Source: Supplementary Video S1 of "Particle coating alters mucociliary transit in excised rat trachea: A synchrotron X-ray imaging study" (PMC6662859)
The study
The authors excise tracheas from normal female Wistar rats (about 12 weeks old), mount them in a humidified chamber with simulated ventilation, blow 20 µm alumina marker particles onto the inner surface, and image them by phase contrast X-ray. Particles are uncoated, carboxyl (COOH) coated or amine (NH2) coated. Aerosolised hypertonic saline is applied after 2 min of baseline in a 20 min session.

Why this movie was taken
It is an example of the image sequences used for manual particle tracking. It is a single greyscale X-ray view through the trachea, with no fluorescent marker. The field is about 1.1 mm across (0.53 µm detector pixels, before any resizing of the movie). The text gives one image every 500 ms, but the methods give three per breath; the movie's interval is not stated. The caption does not say which coating is shown, or whether the frames precede or follow saline. No clock or scale bar is visible in the two frames seen.

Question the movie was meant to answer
Do the marker particles change position on the tracheal surface over time, and if so, in what direction, how fast, and how uniformly?

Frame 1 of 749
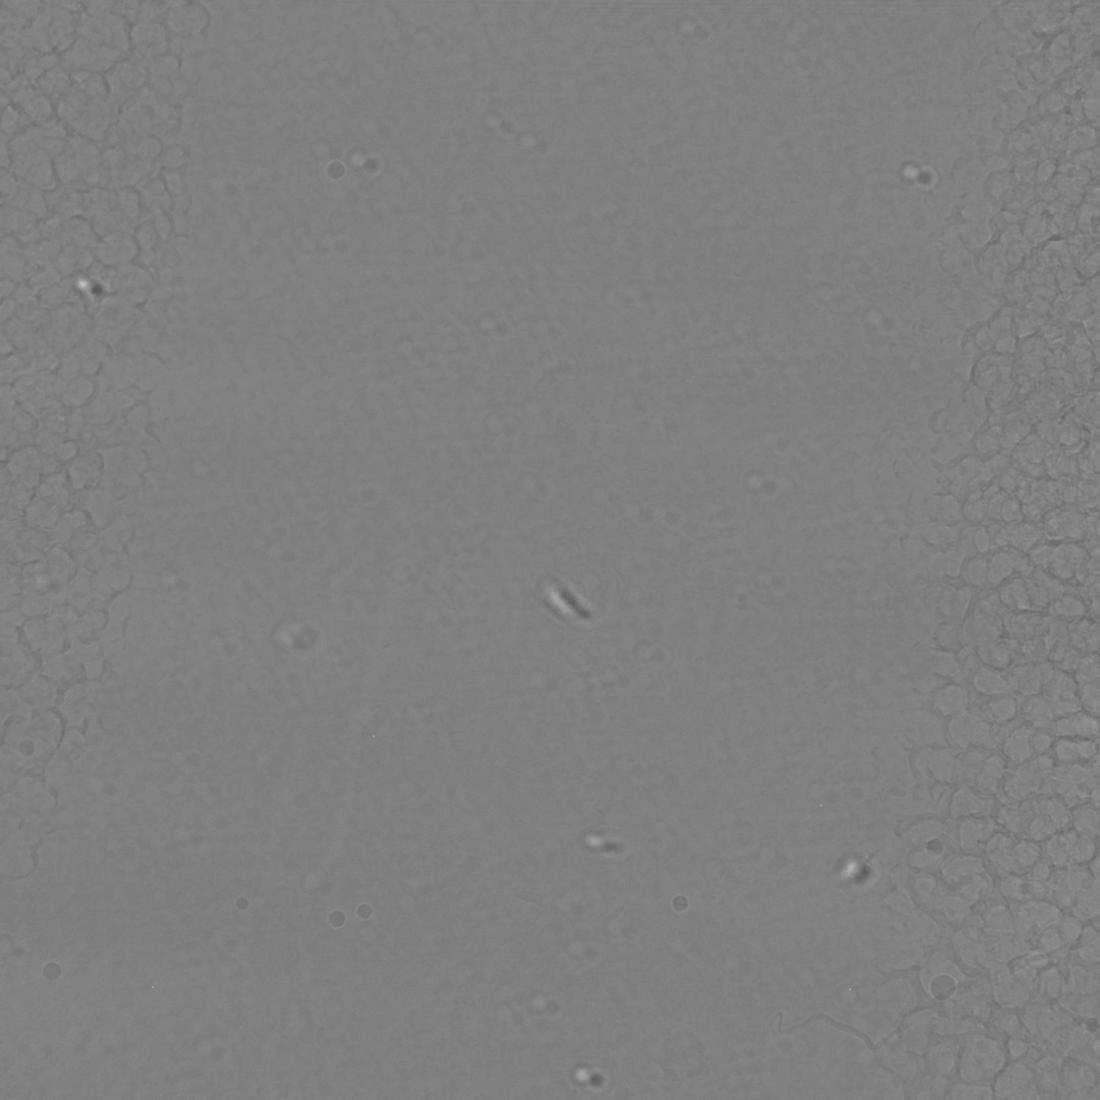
This is a rat tracheal wall whose lining works as a conveyor. Ciliated cells beat in a thin watery layer and push the overlying mucus, secreted by neighbouring cells, toward the larynx, carrying inhaled debris out. After excision the tissue has lost its blood and nerve supply, but cilia generate their own beat and can keep working if warm and moist. The alumina particles stand in for inhaled debris: their movement reports local transport, which depends on ciliary beating, mucus properties and hydration, and how firmly a particle adheres. Saline, by drawing water onto the surface, and the particle coatings may alter these.

At this moment, isolated particles rest sparsely on the airway surface, seen as small round discs close to the expected 20 µm. Several lie separately, and two sit nearly touching. The paired bright and dark spots share one offset, so they are probably background-correction artefacts rather than particles. Packed polygonal cells flank a smoother zone; these are probably chondrocytes in cartilage, although fat cells outside the wall are possible. They offer a tissue reference for judging transport against whole-wall movement. Cilia and mucus are not resolved, and overlapping walls hide each particle's depth. One frame cannot show whether the conveyor is running.

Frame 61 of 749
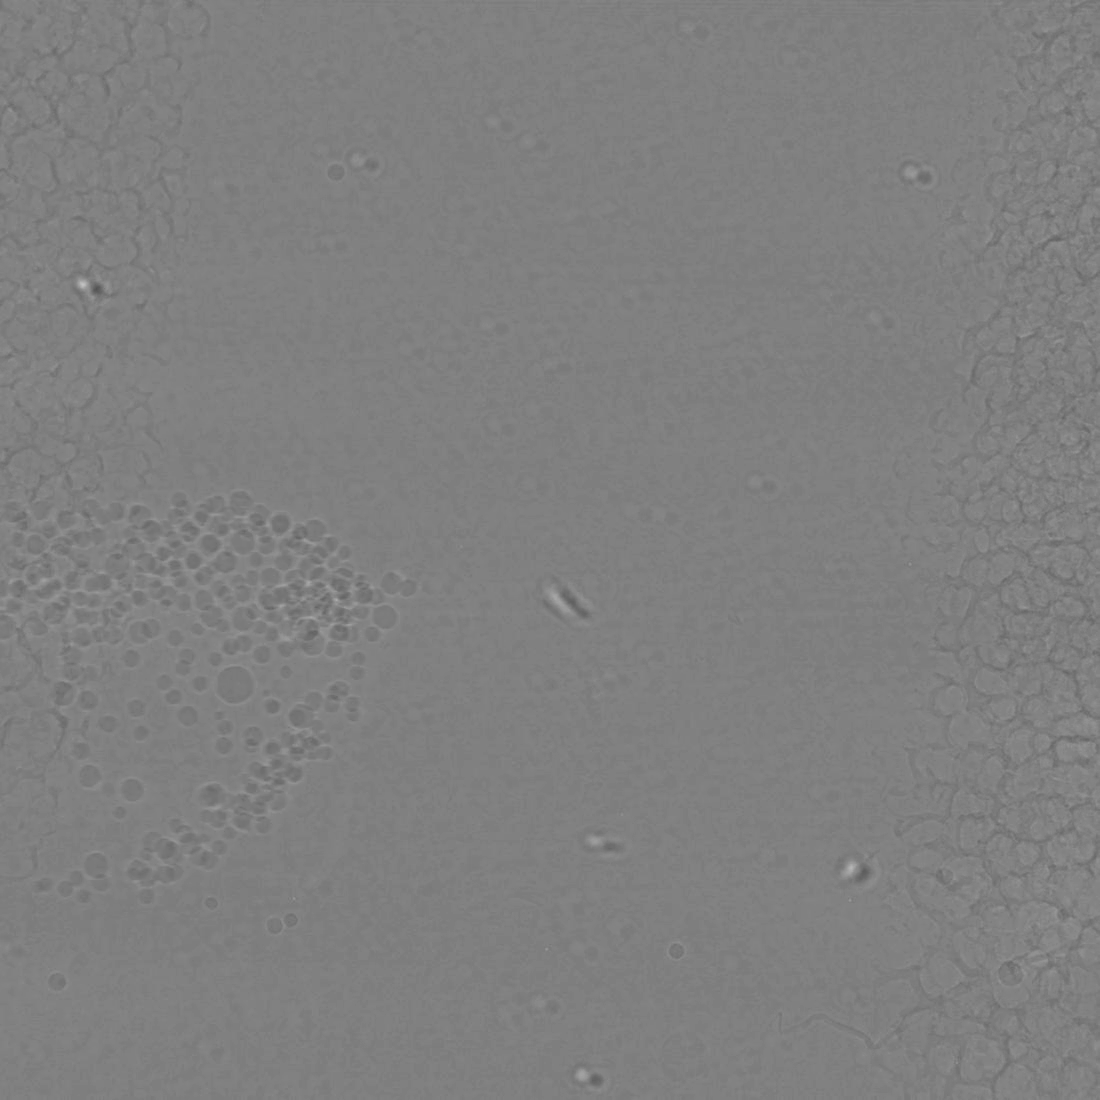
The airway has just received a dense new load of foreign particles, which slid in from beyond the field. In the exposure before the crowd appears, its leading particles cross one flank as streaks about 100 µm long, blurred by their own speed. By the next exposure the front lies about 300 µm farther on, and a crowd of small round bodies, mostly near 20 µm, covers part of that flank. Each exposure is held for about 15 frames here, so if exposures are 500 ms apart the front moved at about 600 µm/s. Clearance on the mouse tracheal wall runs near 55 µm/s (PMC8959816), so a puff of air or a slug of liquid explains this arrival better than cilia.

The earlier particles show that surface movement is uneven. The close pair travelled roughly 60–70 µm toward that flank and drew closer together, mostly before the load arrived, with a partial reversal later. A neighbour moved about 30 µm the same way, another about 45 µm nearly at right angles, and one hardly moved. The flanking cells shifted only 2–3 µm, so whole-wall motion cannot explain this. Patchy ciliary transport and differing adhesion are plausible, but airflow or fluid could contribute. The stationary bright-dark pairs further support their reading as artefacts.

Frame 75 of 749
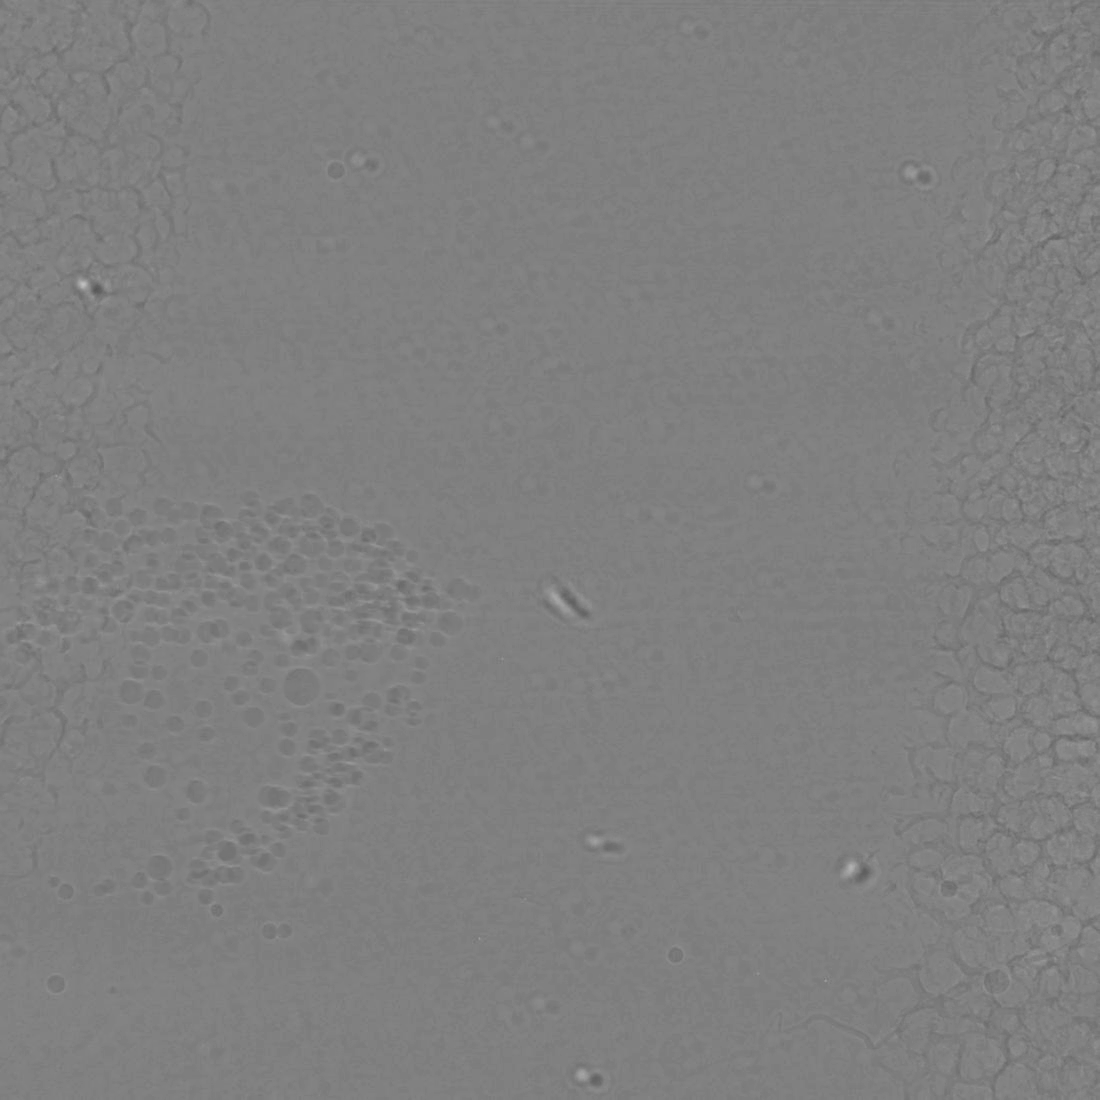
The airway is still carrying the particle crowd as a coherent raft, but far more slowly than it arrived. Leading, trailing and central bodies, including the largest one, all advanced about 60–70 µm from the flank into the smoother zone, keeping nearly the same arrangement. That took one exposure step, or about 130 µm/s if exposures are 500 ms apart, against roughly 600 µm/s on arrival. Most discs are smeared along their path, so they were moving during the exposure itself. A shared mucus sheet driven by many cilia could move particles together like this, but a puff or liquid slug losing speed explains the deceleration as well.

The transport is local: the close pair just outside the raft drifted only about 5 µm, slightly backward, distant singles barely moved, and the flanking cells shifted by less than 3 µm. Those stragglers probably adhere to the surface or lie beyond the moving mucus. If the flanks are cartilage rings, the raft is travelling along the tracheal axis, but which end is the larynx is unknown.

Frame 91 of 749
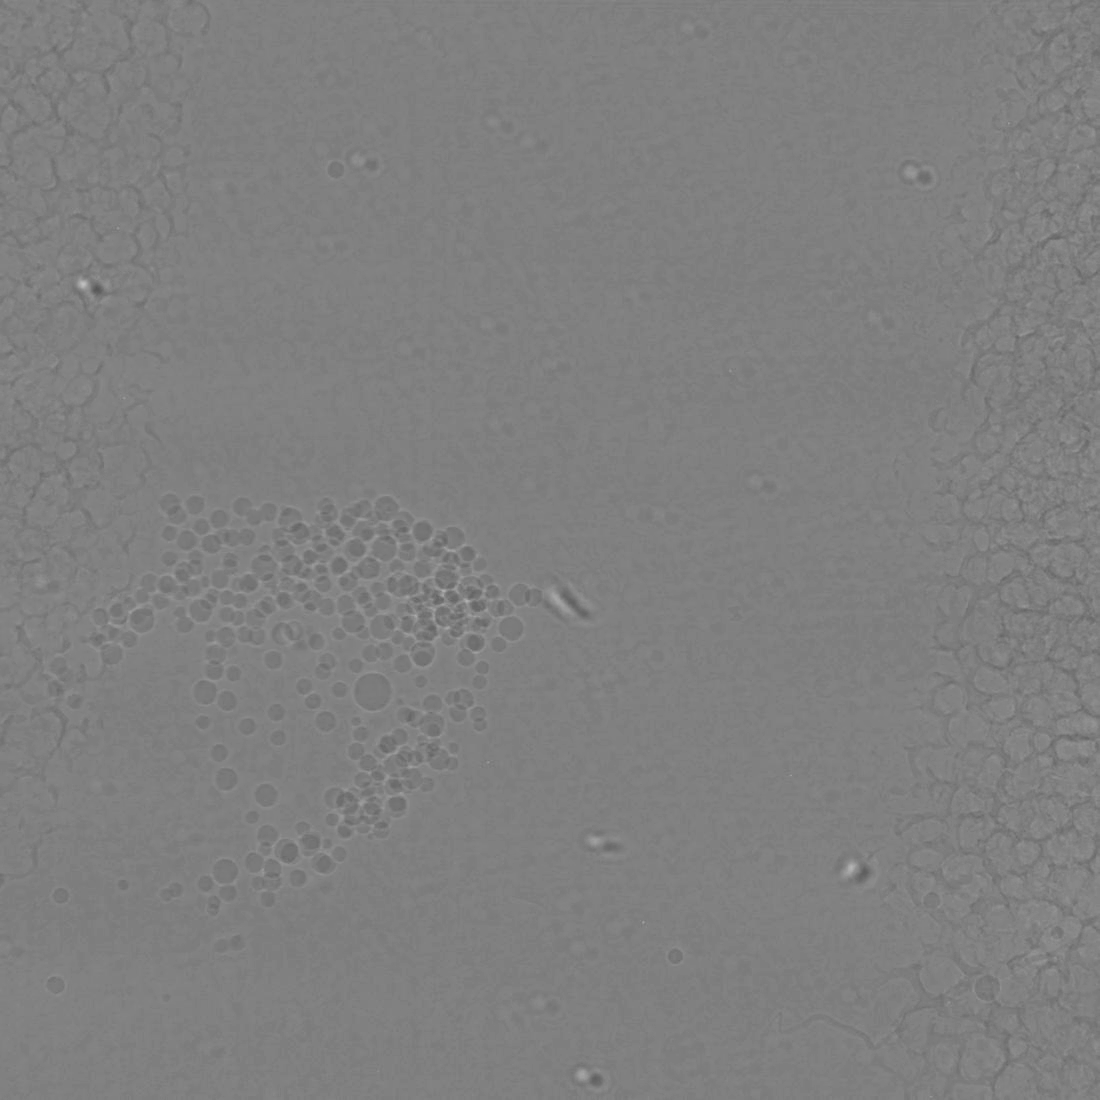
The particle crowd is still being carried along the airway surface, but the raft is gathering toward its front. The largest body advanced about 70 µm in one exposure step, much the same as before, or about 140 µm/s if exposures are 500 ms apart. Trailing bodies covered roughly 70–80 µm against 60–67 µm at the leading tip, so the front has become more crowded, with more overlapping discs. Mucus ahead probably resists more, or cilia there propel it more slowly; a sliding liquid film slowing at its edge could look the same. The rear has mostly left the flanking cells without a dense following stream, which suggests one discrete load.

Just outside the raft, the close pair travelled nearly 50 µm the opposite way. That corrects my view of it as a straggler held in place: it probably rides a return current or a differently driven patch of fluid. Several other single particles and the flanking cells held position, so transport remains sharply local.

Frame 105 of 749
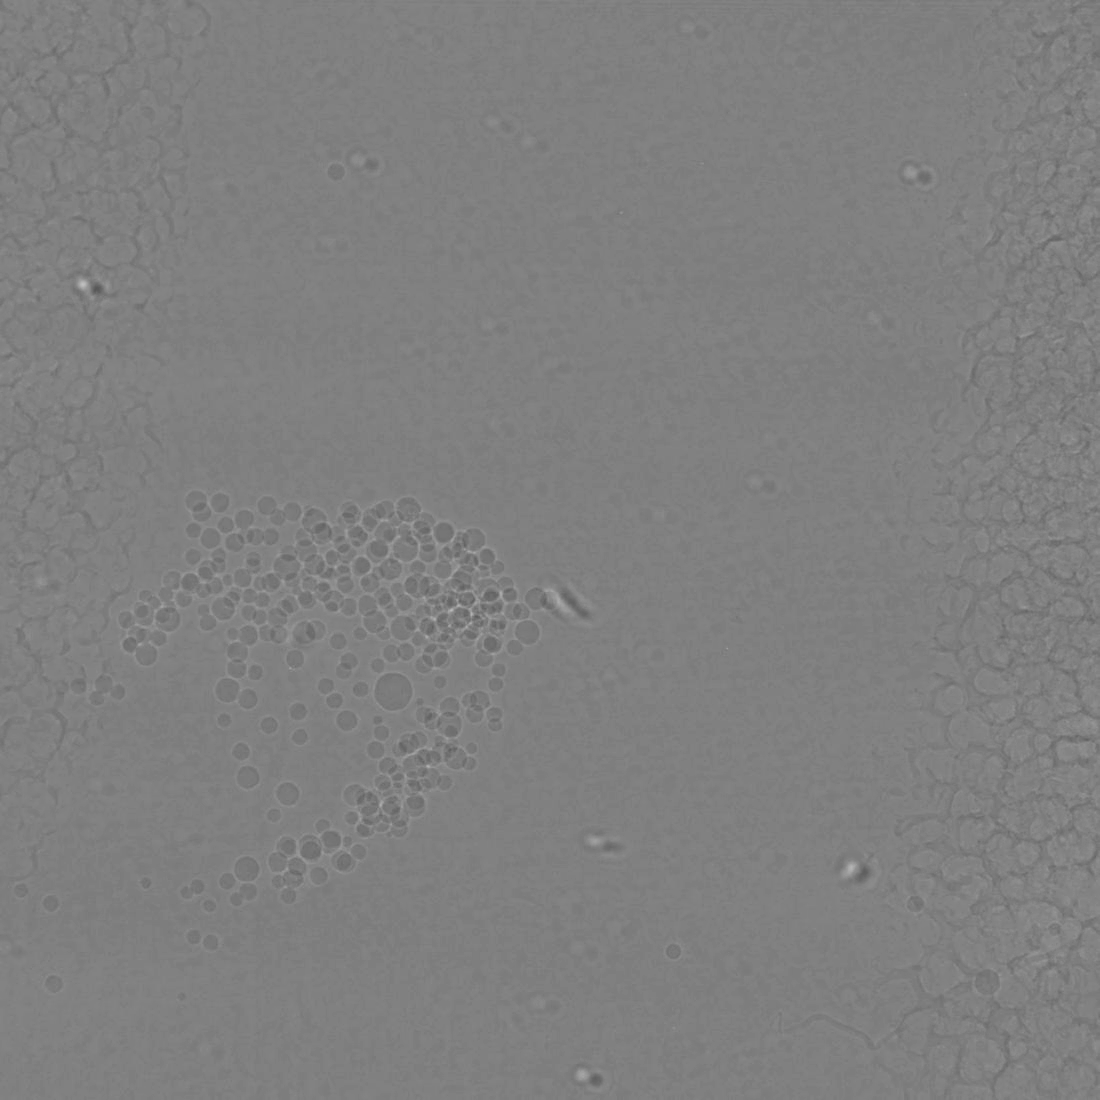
The particle raft is still moving the same way, but its transport has slowed sharply. The largest body advanced only about 20 µm in one exposure step, a third of its last one. The leading bodies gained about 16 µm and the trailing arm 25–35 µm, so the raft keeps compressing toward its front.

The close pair outside the raft kept moving backward, but only about 25 µm, roughly half its former step. Slowing on both sides would fit linked forward and return flows losing their drive. A spreading liquid film or an arriving puff running down could do this, as could weaker ciliary beating or greater mucus resistance. One step cannot separate steady creep from a stop-start advance. Over the exposures so far the flanking cells have also shifted by 2–3 µm and returned every third exposure, as expected from three exposures per simulated breath, so a breathing influence on this unevenness is possible.

One single particle beside the far flank moved about 15 µm opposite to the raft, while others barely shifted. Opposing motion therefore extends beyond the pair, which argues against one uniform clearance stream at this moment.

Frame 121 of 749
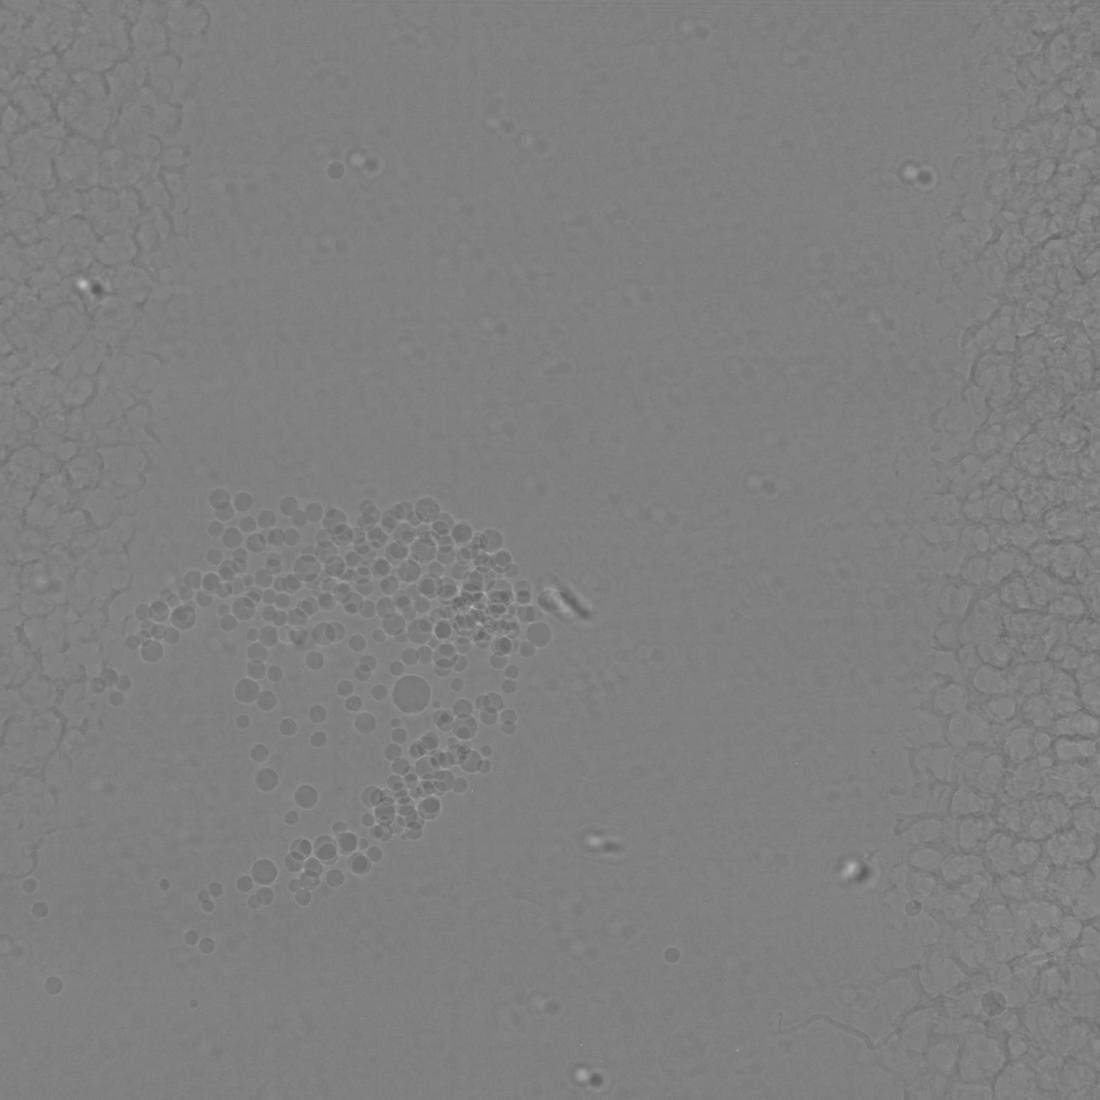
The mucus or liquid film carrying the raft keeps creeping instead of stopping. The largest body advanced about 18 µm in one exposure step, only slightly below the last. Particles at the leading tip gained 11–13 µm, while much of the upper rear gained 20–23 µm, so compression against something slower ahead continues, though gently.

The close pair outside the raft has almost stopped, moving back only about 3–4 µm. Forward creep has therefore outlasted the return drift, which weakens my suggestion of one linked circulation. A small particle roughly 60 µm from the pair moved forward with the raft, so the moving layer's edge is sharp, probably reflecting patchy ciliary drive, adhesion or a film boundary.

Over the far flank's cells, one particle moved about 20 µm nearly at right angles to the raft while those cells held within a few micrometres. Surface transport remains locally directed, and ciliary drive is still unproven.

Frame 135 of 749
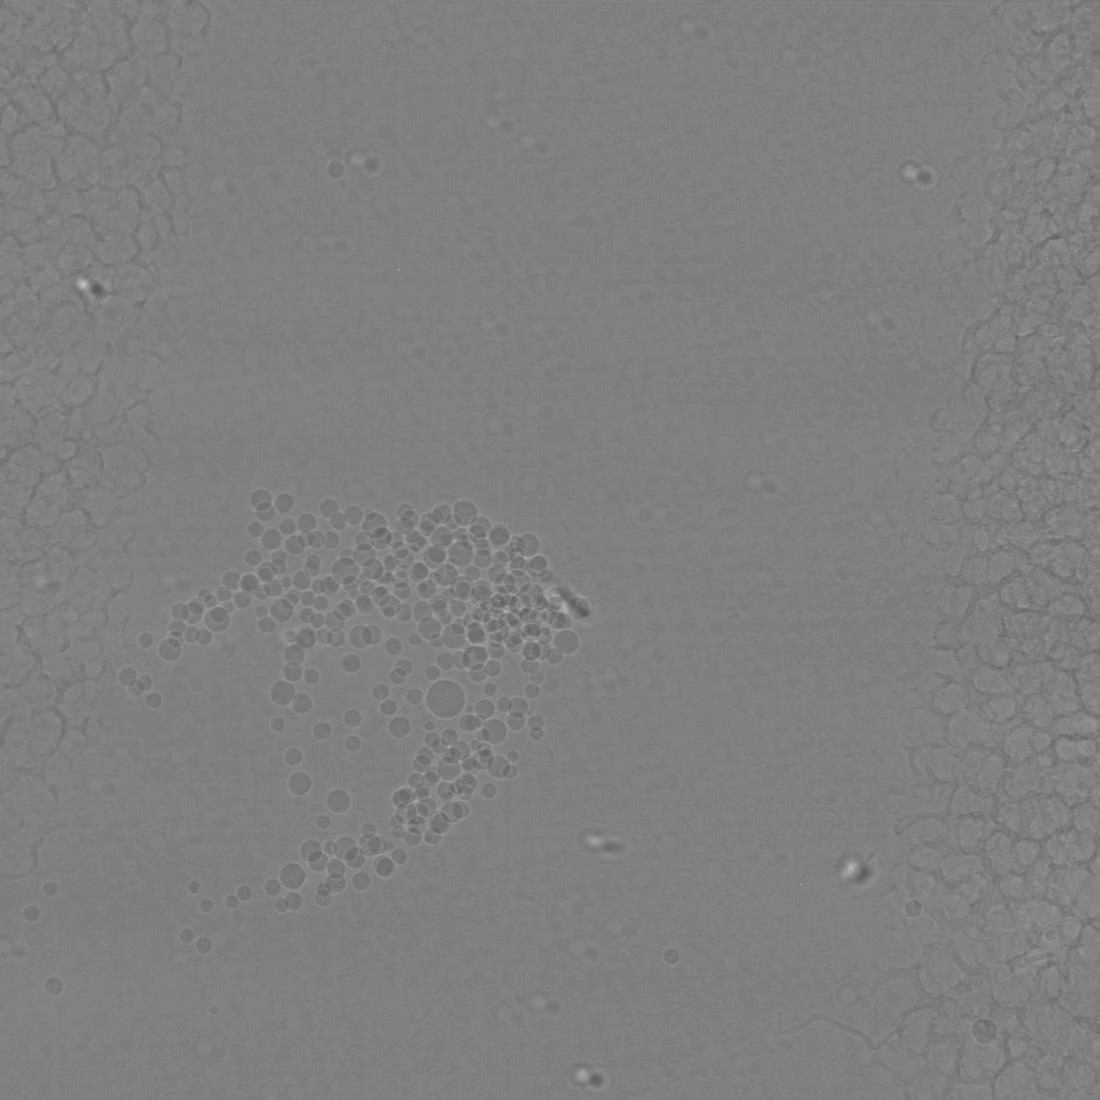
The layer carrying the raft takes a larger step as the simulated breath returns to the same phase. The largest body advanced about 34 µm in one exposure, nearly twice its last step though still half the early ones. The flanking cells shift by 2–3 µm in a rhythm that repeats every third exposure, and this step falls where their shift peaks, the phase at which the raft also took its early 70 µm step. Airflow or wall movement pushing the raft once per breath would explain the gain without renewed ciliary drive, and a film running down overall remains possible, though one such return is thin evidence.

Particles along one side of the raft gained about 38–42 µm, against 28–31 µm along the opposite arm and at the leading tip. The raft is therefore shearing and turning slightly as well as compressing, as expected if the drive or drag beneath it is patchy.

The close pair moved back only about 4 µm, so the return drift did not revive with the raft. Near it, two neighbouring singles went opposite ways, about 20 µm forward and 9 µm back. Over the far flank, one particle moved about 30 µm, still nearly at right angles to the raft. Transport remains locally directed.

